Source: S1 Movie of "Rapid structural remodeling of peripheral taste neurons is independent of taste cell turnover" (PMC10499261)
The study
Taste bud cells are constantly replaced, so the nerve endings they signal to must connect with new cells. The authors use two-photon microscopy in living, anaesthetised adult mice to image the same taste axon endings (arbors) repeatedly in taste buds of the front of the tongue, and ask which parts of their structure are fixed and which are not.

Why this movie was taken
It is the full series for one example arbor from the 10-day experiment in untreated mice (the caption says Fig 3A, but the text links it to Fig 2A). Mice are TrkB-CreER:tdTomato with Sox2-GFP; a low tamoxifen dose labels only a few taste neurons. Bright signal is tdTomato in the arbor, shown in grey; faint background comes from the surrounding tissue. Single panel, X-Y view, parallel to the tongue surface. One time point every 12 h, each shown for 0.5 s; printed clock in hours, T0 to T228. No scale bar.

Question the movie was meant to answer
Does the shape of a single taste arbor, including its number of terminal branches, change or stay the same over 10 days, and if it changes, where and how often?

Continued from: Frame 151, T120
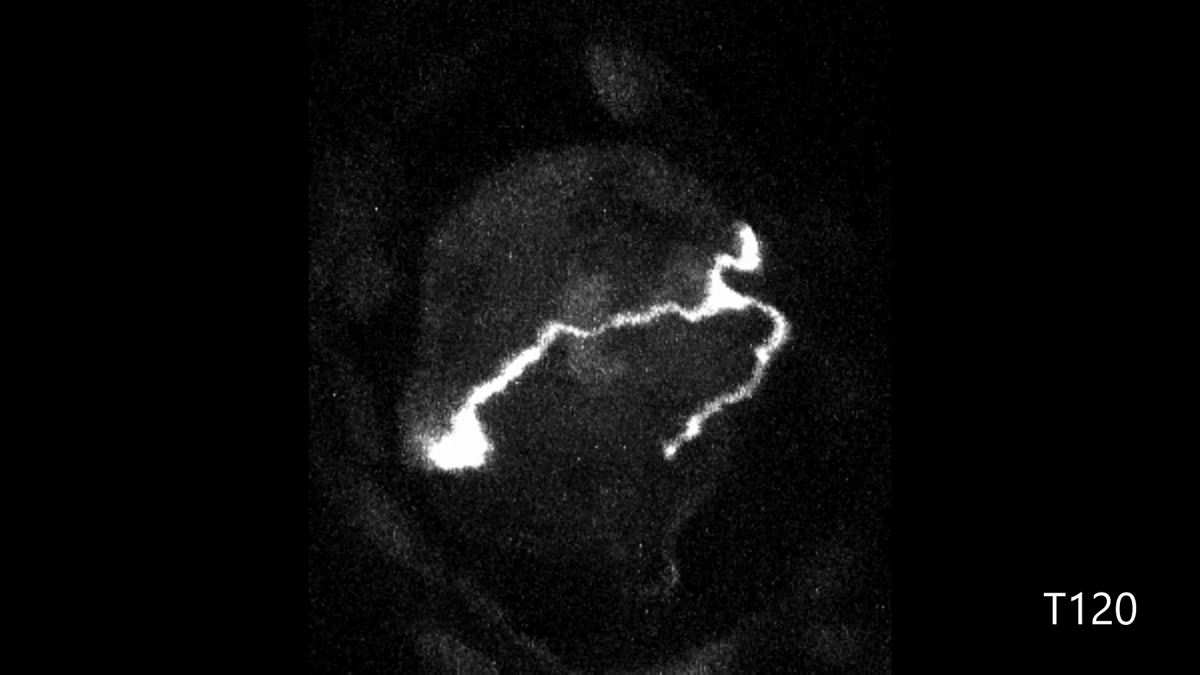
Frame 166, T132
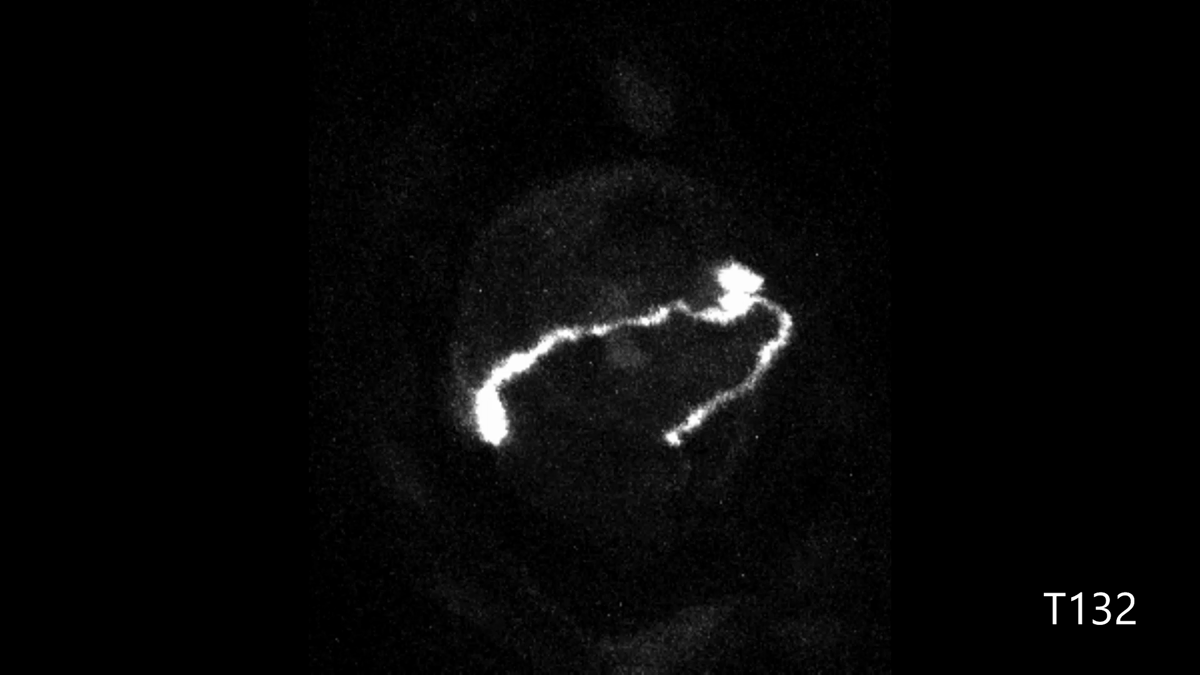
The arbor shows no clear gain or loss of a terminal branch this interval: it keeps three visible endings on the same backbone. The winding branch that enlarged by T120 is now a compact, two-lobed knob against the shaft. The neuron may have pulled this ending back, but its concentrated brightness also fits a fibre now running more steeply through the bud, with its length hidden along the viewing axis. The bud's upper margin has moved inward too, so my T120 caution was warranted: some of that outward reach was probably tilt. The branch's persistence over a day still separates it from its vanished partner.

The opposite ending changes from a broad foot to a single elongated body, moving inward about as far as the nearby bud margin, so leaning explains much of this. The linking process loses its sharp kink, as it has before. The long branch keeps its bend, reach and small tip bead, still the steadiest ending.

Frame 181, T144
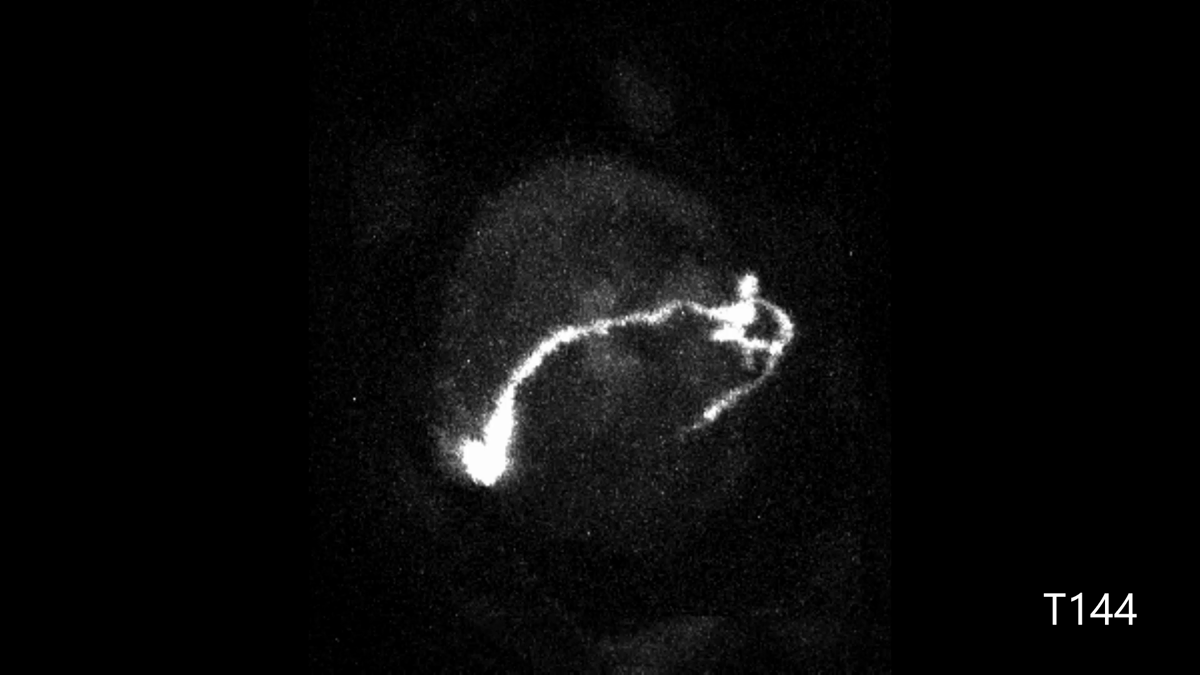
The arbor gains a candidate branch around the bend of the long process, near the stretch that sprouted by T108. At the bead just past the bend, present since T0, a process now runs back inward to a thickened end close to the backbone, with a short, faint spur off its side. The neuron may be sprouting again, or re-exposing the inward process I took as lost at T120. Meanwhile the two-lobed knob has shrunk to one small bulb on a short neck. That may be partial withdrawal, but the thickened end lies beside the knob's base, so part of the knob's fibre may have leaned over, its far end merely overlapping the bead in this flattened view.

The long branch loses its tip bead and ends in a faint thread, with a bead farther back. It still reaches about as far, so it may be starting to retract or may only have thinned at the end.

The opposite ending extends and gains a broad, bright foot. The nearby bud margin also shifts outward, so tilt probably accounts for part of this.

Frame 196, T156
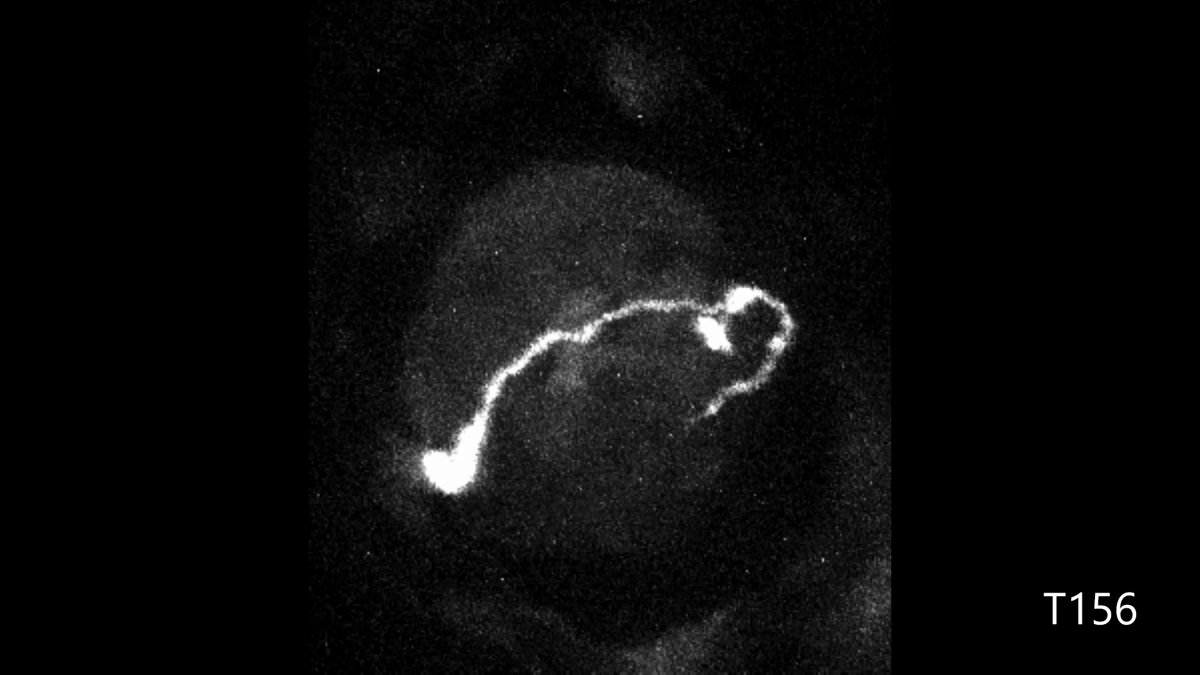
The arbor simplifies around its bend, withdrawing or hiding fine side processes while keeping the backbone. The inward process that met the bead just past the bend at T144 is gone, as is its faint spur; the bead itself is long-standing. The process's thickened end probably persists as the bright elongated body now lying beside the backbone. Faint signal, well above that of the surrounding bud, bridges the narrow space between them, so the body is probably still joined to the backbone by a thin or steep neck. It could be a fibre from the backbone that has leaned differently, which would make the T144 join an overlap, or an ending whose outer link has thinned below detection during retraction. A shed fragment is less likely.

The small bulb on its neck has become a rounded swelling on the shaft, continuing its apparent withdrawal since T120.

The long branch keeps its reach and faint tip, weakening my suggestion of retraction at T144. The opposite ending stays thick and moves outward with the nearby bud margin, so its apparent extension is mostly tissue shift or tilt.

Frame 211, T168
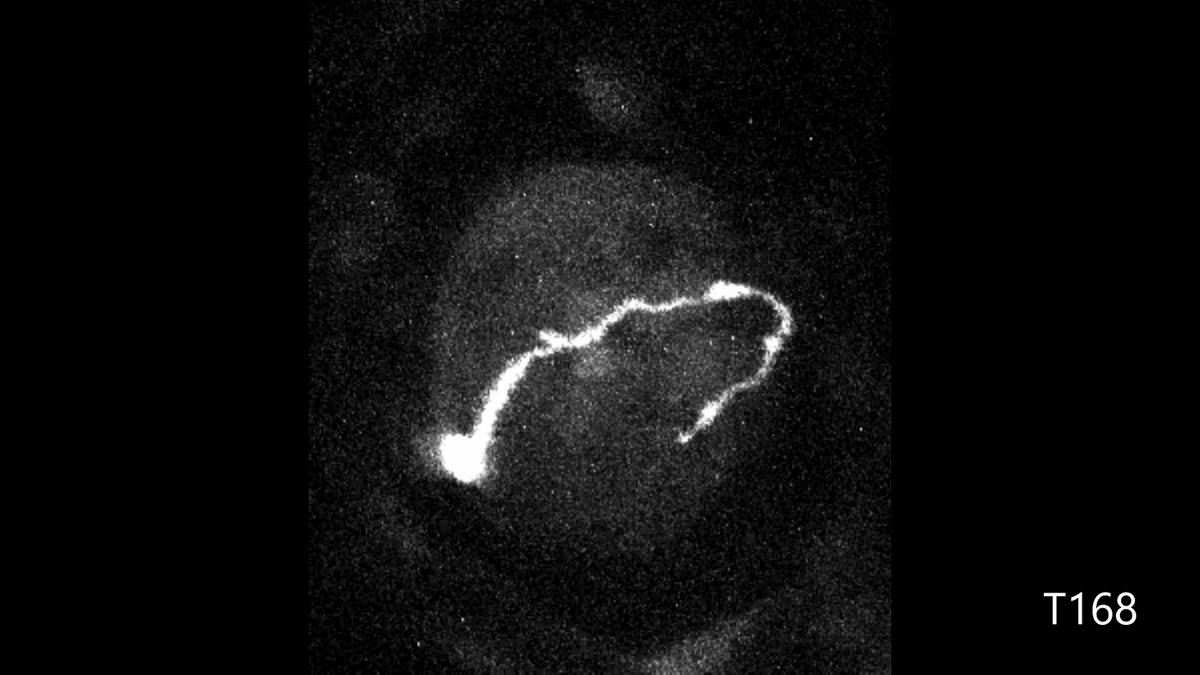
The arbor completes its simplification around the bend, while a candidate sprout shows elsewhere. The bright body that lay beside the backbone is gone, and the rounded swelling on the shaft has flattened into a slim spindle. The neuron has probably absorbed what remained of both side processes. The shafts around them are as bright as before, so weaker signal cannot account for the loss of so bright a body, though an upright fibre could still be hidden against the shaft, and clearance of a shed fragment would look the same.

Midway along the linking process, a short, blunt spur now points back toward the opposite ending. It may be an early terminal branch away from the bend, a local fold in the fibre, or a doubling where the tongue moved between optical sections, a known hazard of this imaging (PMC11642993).

The long branch replaces its faint thread with a well-filled tip and a bead just behind, at nearly the same reach, which further weakens my T144 suggestion of retraction. The opposite ending is rounder and has moved inward with the bud margin, so tilt suffices.

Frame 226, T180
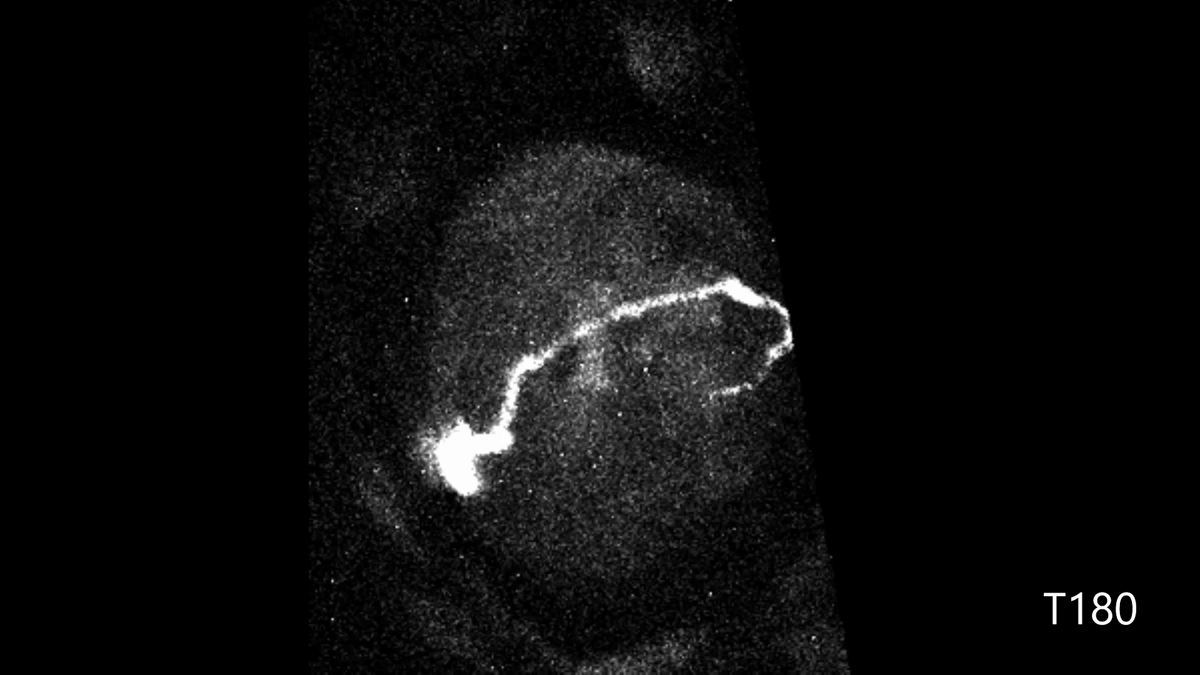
The arbor's long branch looks about a third shorter, but retraction is not secure. The bend and the bead just past it stay put, while beyond them the well-filled shaft and tip are replaced by a thin, faint process that turns inward and stops well short of its T168 reach. The neuron may be withdrawing this terminal. Against that, the bud was evidently imaged from a turned position, with the field's edge grazing the bend, and the tissue is as bright but grainier than before, so a tip lying steeper or deeper could escape detection. The thinning is too strong for the extra grain alone to explain.

The blunt spur on the linking process is gone and its shaft runs smoothly, fitting a brief sprout, a fold that relaxed or an imaging fault at T168.

The opposite mass now meets the backbone through a thick sideways elbow, perhaps a regrowing side branch or an upright fibre leaning. With only two ends visible, the parent axon's entry is most likely hidden within this bright mass, so it should not be counted wholly as a terminal ending.

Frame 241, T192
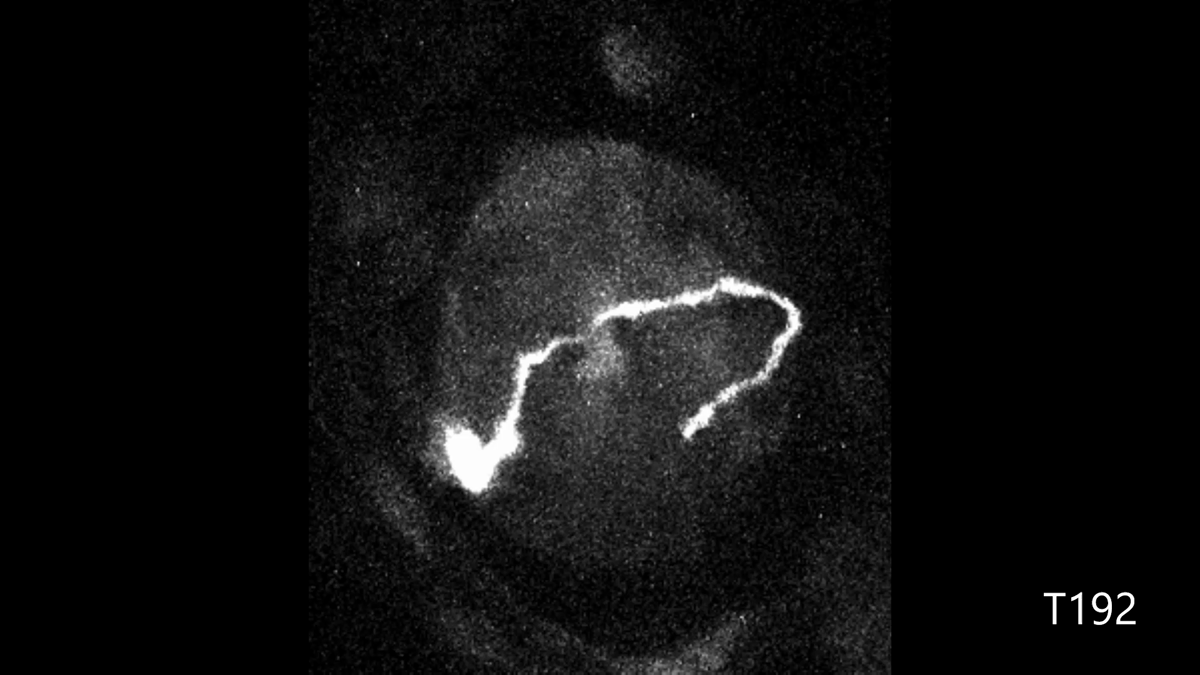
The arbor's long branch is again visible over its T168 length: beyond the bend, the faint, short process of T180 is a well-filled shaft that runs farther inward and ends in a thickened tip, almost exactly where the tip lay at T168. Twelve hours would probably allow the neuron to re-extend and refill this ending, but a return to the same end point at full thickness fits at least as well with a tip that ran too deep or steep to be captured at T180. Either way, this terminal was not lost.

The linking process now narrows to a thread midway and resumes after a small sideways step beside a faintly bright patch. It was already dim there at T180. Signal along the thread stays well above the surrounding tissue, so the axon is probably continuous, with a thin or steeply running segment, and tongue movement between optical sections could add to the step.

The thick mass opposite changes from a sideways elbow to a V, its arms more upright, which favours leaning fibres over a regrowing side branch. No new ending is clear.

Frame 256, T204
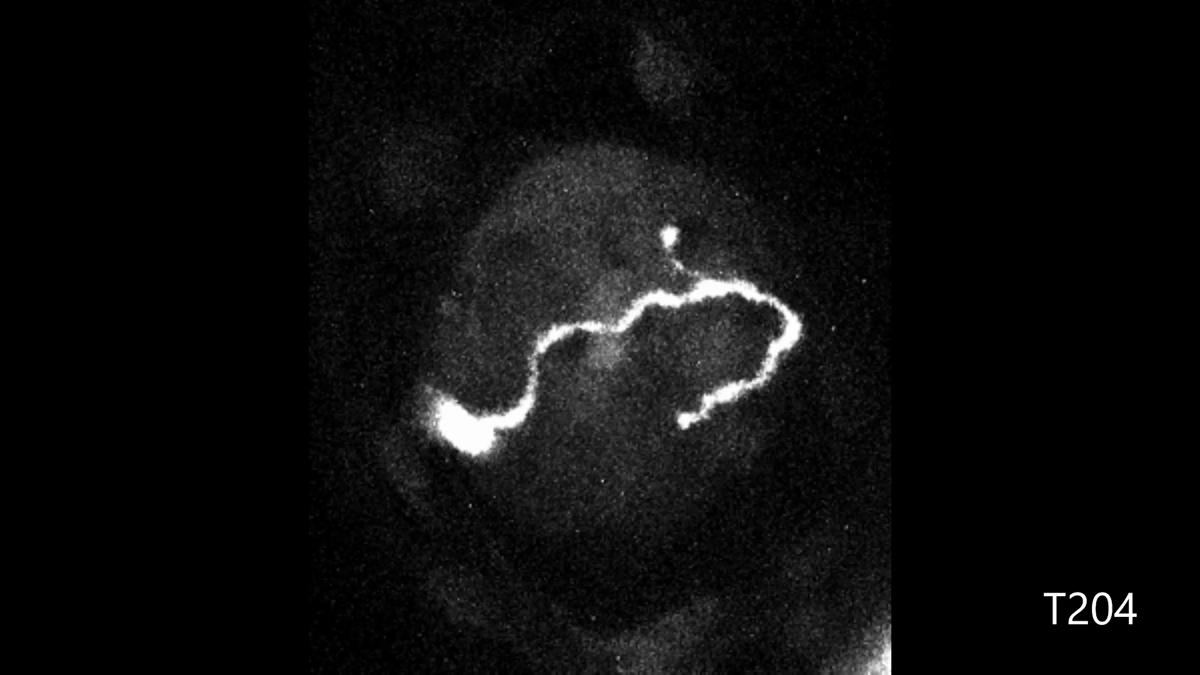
The arbor gains a candidate terminal branch, a very fine process that leaves the long branch some way before its bend and ends in a bright bulb toward the bud margin. The outward branch first seen at T108 arose on the same stretch but only about two-thirds as far back from the bend, and the small bump seen at T192 lay nearer that older site. So this is probably a separate sprouting point, though the whole stretch may be a favoured region. The bulb may be an exploring tip loaded with cytoplasm, but a process already being withdrawn could look the same, and no contact with a taste cell can be judged. The thick mass at the opposite end has shifted in a similar direction, so a hidden upright fibre leaning into view remains possible.

The linking process is again continuous and well filled where it had narrowed to a thread, supporting an intact axon at T192. The long branch keeps its bend and nearly its reach, now with a small tip bead. The thick mass changes from a V back to a sideways elbow, again fitting leaning fibres better than growth.

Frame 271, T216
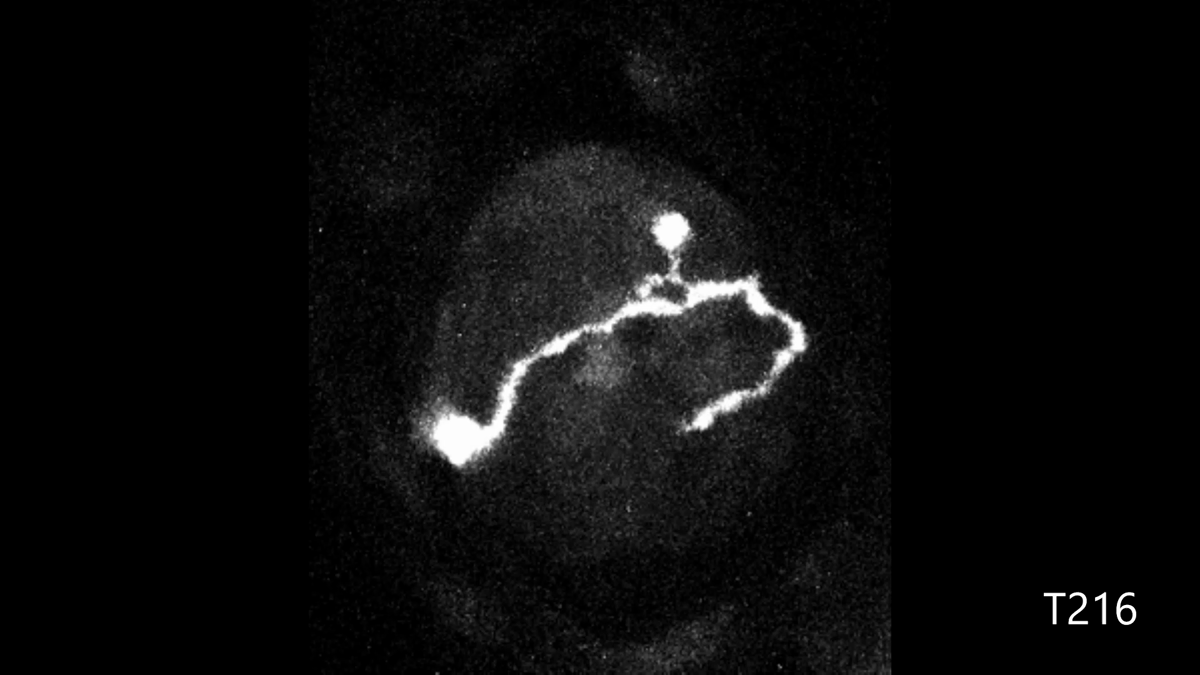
The arbor keeps its newest terminal branch and invests in it. The bulb that appeared by T204 stays in nearly the same place but is now about twice as wide and much brighter, on a stalk that is still thin. This makes the withdrawal I allowed at T204 less likely. The neuron is probably moving cytoplasm and membrane into the ending, or the tip has turned to climb along the taste cells, so that we see its length end-on. The movie cannot separate these, nor show contact with a taste cell.

From the stalk's base, a fine, beaded twig now runs back beside the linking process and ends in a small swelling. It is probably a second exploratory sprout, which would add a terminal, although it could touch or cross the shaft.

The linking process straightens, as it has before, and the long branch keeps its bend and reach while its tip bead becomes a tapered end. The thick mass opposite is compact again, which still fits leaning fibres.

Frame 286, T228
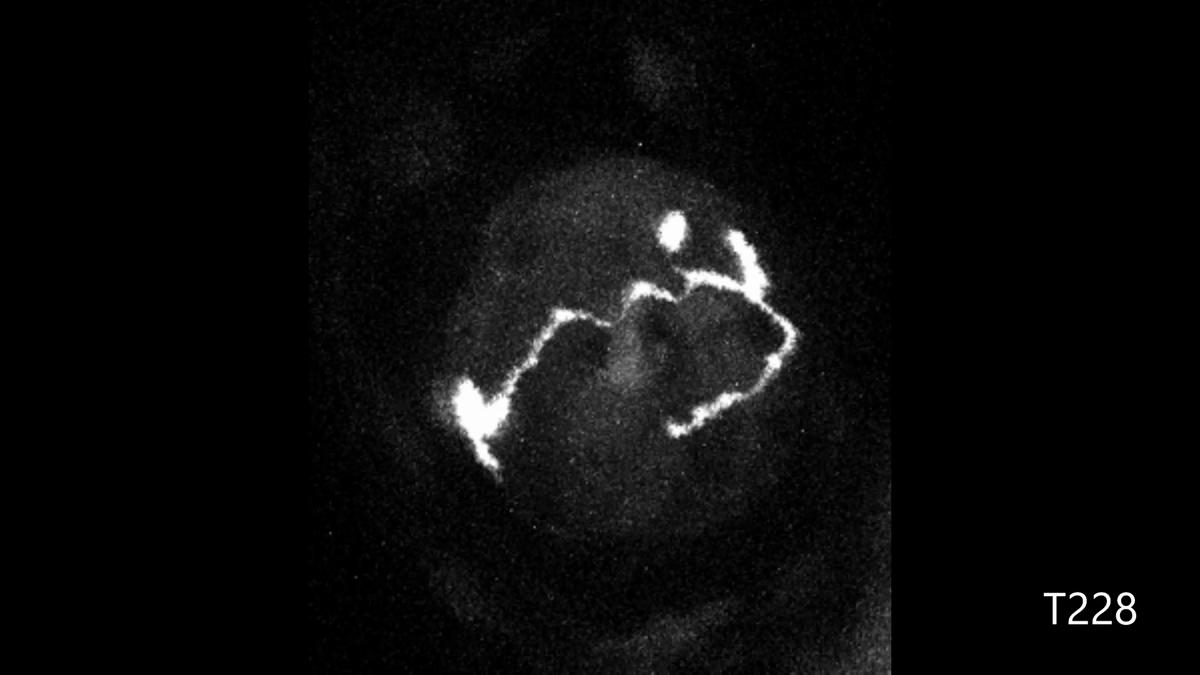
The arbor is still remodelling as the series ends, with a thick new branch near the bend. It rises toward the bud margin from where T216 showed only a small bump, so the neuron has probably extended another terminal from this sprouting-prone stretch. A hidden upright fibre leaning over could contribute, but the bulb nearby barely moves.

That bulb persists, about a quarter narrower, but its stalk is no longer visible; a short spur on the shaft points toward it. The link may have thinned below detection or been severed. The beaded twig is no longer distinct, either withdrawn or overlain by the linking process, which is now wavy and thread-thin in two places but probably continuous.

The opposite mass opens into a V with a new tapered process, either growth or a tilted fibre. The long branch keeps its bend and reach.

Over these 9.5 days the inner part of the linking process and the long branch persist, while the edge portion, the side branches and the visible ending number change repeatedly, often within 12 hours. Whether taste-cell turnover drives this is not shown.

